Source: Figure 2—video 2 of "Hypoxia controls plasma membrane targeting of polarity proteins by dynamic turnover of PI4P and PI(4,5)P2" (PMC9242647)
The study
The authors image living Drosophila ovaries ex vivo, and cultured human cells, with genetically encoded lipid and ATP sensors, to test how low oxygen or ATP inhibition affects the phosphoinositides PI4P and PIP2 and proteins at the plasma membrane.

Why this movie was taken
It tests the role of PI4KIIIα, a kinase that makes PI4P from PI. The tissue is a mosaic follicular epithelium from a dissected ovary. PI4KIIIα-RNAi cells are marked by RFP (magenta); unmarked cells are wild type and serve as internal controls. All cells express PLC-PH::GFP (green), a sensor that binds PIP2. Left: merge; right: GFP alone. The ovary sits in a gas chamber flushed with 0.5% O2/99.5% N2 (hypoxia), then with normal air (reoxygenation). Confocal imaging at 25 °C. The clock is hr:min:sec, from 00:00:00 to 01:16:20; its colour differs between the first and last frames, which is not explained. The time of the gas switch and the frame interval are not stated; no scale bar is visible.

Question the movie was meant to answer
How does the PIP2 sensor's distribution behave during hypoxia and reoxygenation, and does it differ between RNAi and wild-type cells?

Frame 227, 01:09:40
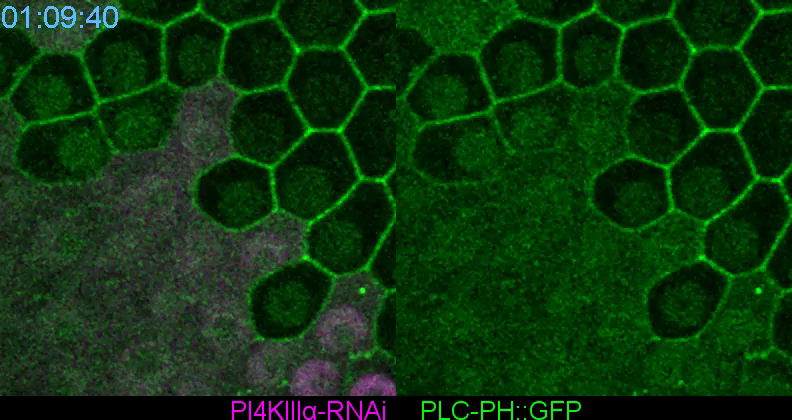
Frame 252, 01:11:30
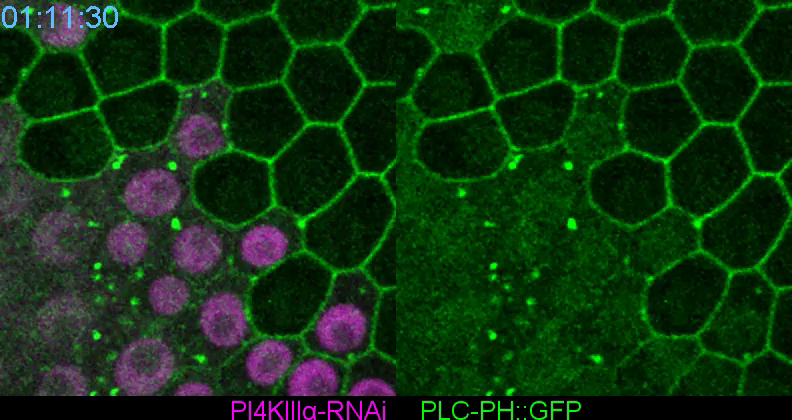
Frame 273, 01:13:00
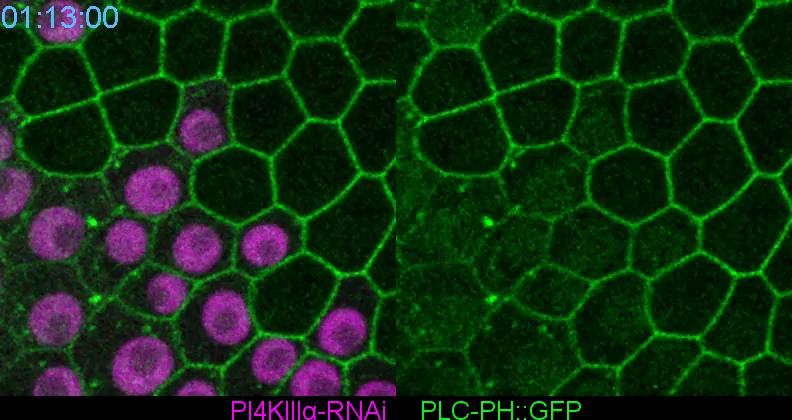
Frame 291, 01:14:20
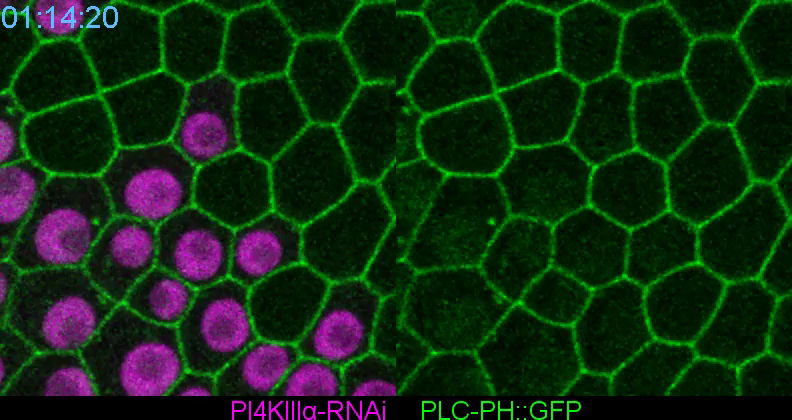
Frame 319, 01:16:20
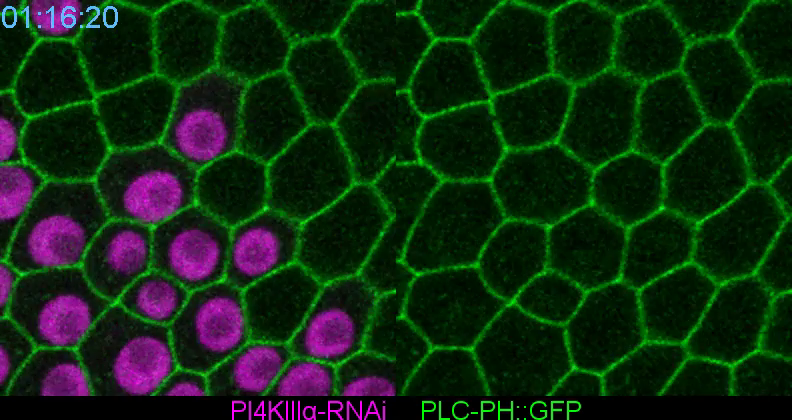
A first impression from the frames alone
Transient bright PIP2-sensor puncta precede plasma-membrane recovery only where PI4KIIIα is depleted. Seen: after RNAi cells begin re-importing RFP, and before most have outlines, PLC-PH::GFP gathers into bright spots (about 01:10:30 to 01:11:40). These thin out as borders become continuous and are gone by about 01:15:20. Wild-type cells go straight from diffuse sensor to outlines, with no obvious spot stage. Established: PLC-PH binds PIP2 and also IP3, and other PI4-kinases make PI4P on Golgi and endosomal membranes. Inference: with PI4KIIIα scarce, PIP2 may first be made on internal membranes supplied by another PI4-kinase and then delivered, or the sensor may land on the first small PIP2 patches of the plasma membrane. A similar stage in other knockdowns of the same complex would make it a general feature of slow resupply. The slower course may simply expose a stage that is too brief to see in wild type.

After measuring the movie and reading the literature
Sensor spots before membrane recovery: already reported
When oxygen returns, fly cells short of the kinase PI4KIIIα briefly gather a PIP2 sensor into bright internal spots before it goes back to the cell edge, which the authors already describe and plot.

The causal tests this claim needs (paired PI4P and PIP2 sensors, organelle markers, a non-binding sensor) cannot be run on these movies. The observation itself is correct, and it is already a reported result of the paper.

Low oxygen strips the PIP2 sensor PLC-PH::GFP from every cell edge. When air returns, wild-type cells regain outlines first. PI4KIIIα-RNAi cells first gather the diffuse sensor into bright spots. Persistent interior spots appear in 11 of 17 RNAi cells and 0 of 17 wild-type cells, and in all 11 before half border recovery, although 3 of 17 RNAi cells had a speck earlier. Spots peak at 18 against 0 at frame 251 and fall to 3 by frame 289. The clone's edge/interior ratio is about 1.0 at the peak and 2.4 at frame 289. Wild-type neighbours in the same frames rule out focus, gain or splicing.

Repetition is mixed. With the membrane anchor Rbo depleted, 26 of 28 RNAi cells show spots. Eight of 24 wild-type cells also score, though by eye these look clear. In the triple knockdown small clone spots are visible, but 13 of 19 against 7 of 12 cells does not establish genotype restriction in that noisy movie. ttc7 shows no measurable burst (6 of 37 against 1 of 24). An all-wild-type movie shows none by eye.

The best reading is that internal PI4P, which in this genotype returns before membrane PI4P (Fig. 2B), is briefly converted to PIP2. Spots show no preference for cell edges, which argues against lateral membrane patches but not apical or basal ones. That the spots are internal membranes, or carry PIP2, is inferred. Delivery of their PIP2 to the membrane is not shown. A brief stage hidden in all cells is not excluded.

The paper says this already. Its Results describe transient, prominent intracellular puncta "not seen in wild-type cells" that vanish at the onset of membrane recovery, citing this video. Figure 2C plots them. Figures 4 and 5 show the Lgl and rbo cases. The Discussion proposes PIP5K recruitment to internal PI4P puncta and leaves delivery open. Figures 1 and 7 and Figure 5 supplement 1 do not address the RNAi spots. Searches found no closer independent report.

What remains is small: cell counts, lack of edge bias, and a possible difference between knockdowns resting on one movie each.

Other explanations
1) A stage common to all cells, usually too brief to see: about 18%. For: ttc7 (milder delay) shows almost none, so spots may scale with delay; 8 of 24 WT cells in the rbo movie and 7 of 12 in the 3KD movie had detections, probably but not certainly noise. Against: 0 of 17 WT cells in the main movie, although WT half-recovery spans frames 213-293 and overlaps RNAi (247-305; edges shared with RNAi cells blur this). The paper and checks show WT PI4P returning to the PM first, internal puncta later.
2) First small PIP2 patches on apical, basal or lateral PM: about 12%. For: one optical plane; ttc7 spots by eye lie near reforming edges. Against: no edge enrichment.
3) Sensor aggregation or IP3 binding, not PIP2: about 7%. For: no mutant sensor; Lgl::GFP makes few or none in rbo-RNAi. Against: Lgl::GFP makes similar spots in PI4KIIIα-RNAi (Fig. 4).
4) Imaging or display artefact: under 3%. WT cells in the same frames lack spots, and the rbo movie repeats them.

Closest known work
PMC9242647 (opened; the source): the same observation in the same movie, the same genotype restriction and order, and nearly the same hypothesis. Left over here: counts (11 of 17 vs 0 of 17 cells), lack of edge bias, and the caution that my per-cell test does not show genotype restriction in 3KD.
Nakatsu et al. 2012 and Dong et al. 2016: not opened, known only as cited in the source for increased PIP2-positive vesicles in PI4KIIIα knock-out MEFs, apparently a steady-state effect rather than a transient. Searches did not return them.
PMC4310717 (not opened; abstract opening): dPIP5K-dependent PIP2 resynthesis in fly photoreceptors; no such puncta mentioned there.

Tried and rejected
An absolute-threshold detector was dominated by noise in the 3KD movie (38-123 RNAi and 29-119 WT spots per scan); replaced by relative contrast on 3-scan means and persistence per cell. The persistence test still gives WT hits in 3KD (7 of 12) and rbo (8 of 24). Edge enrichment tested: none in main (26% vs 26% of area), 3KD (20% vs 26%) or rbo (31% vs 29%). First segmentation over-split cells. One script failed. Tracking of spots into the membrane was not attempted: 10 s scans in one plane cannot show delivery.

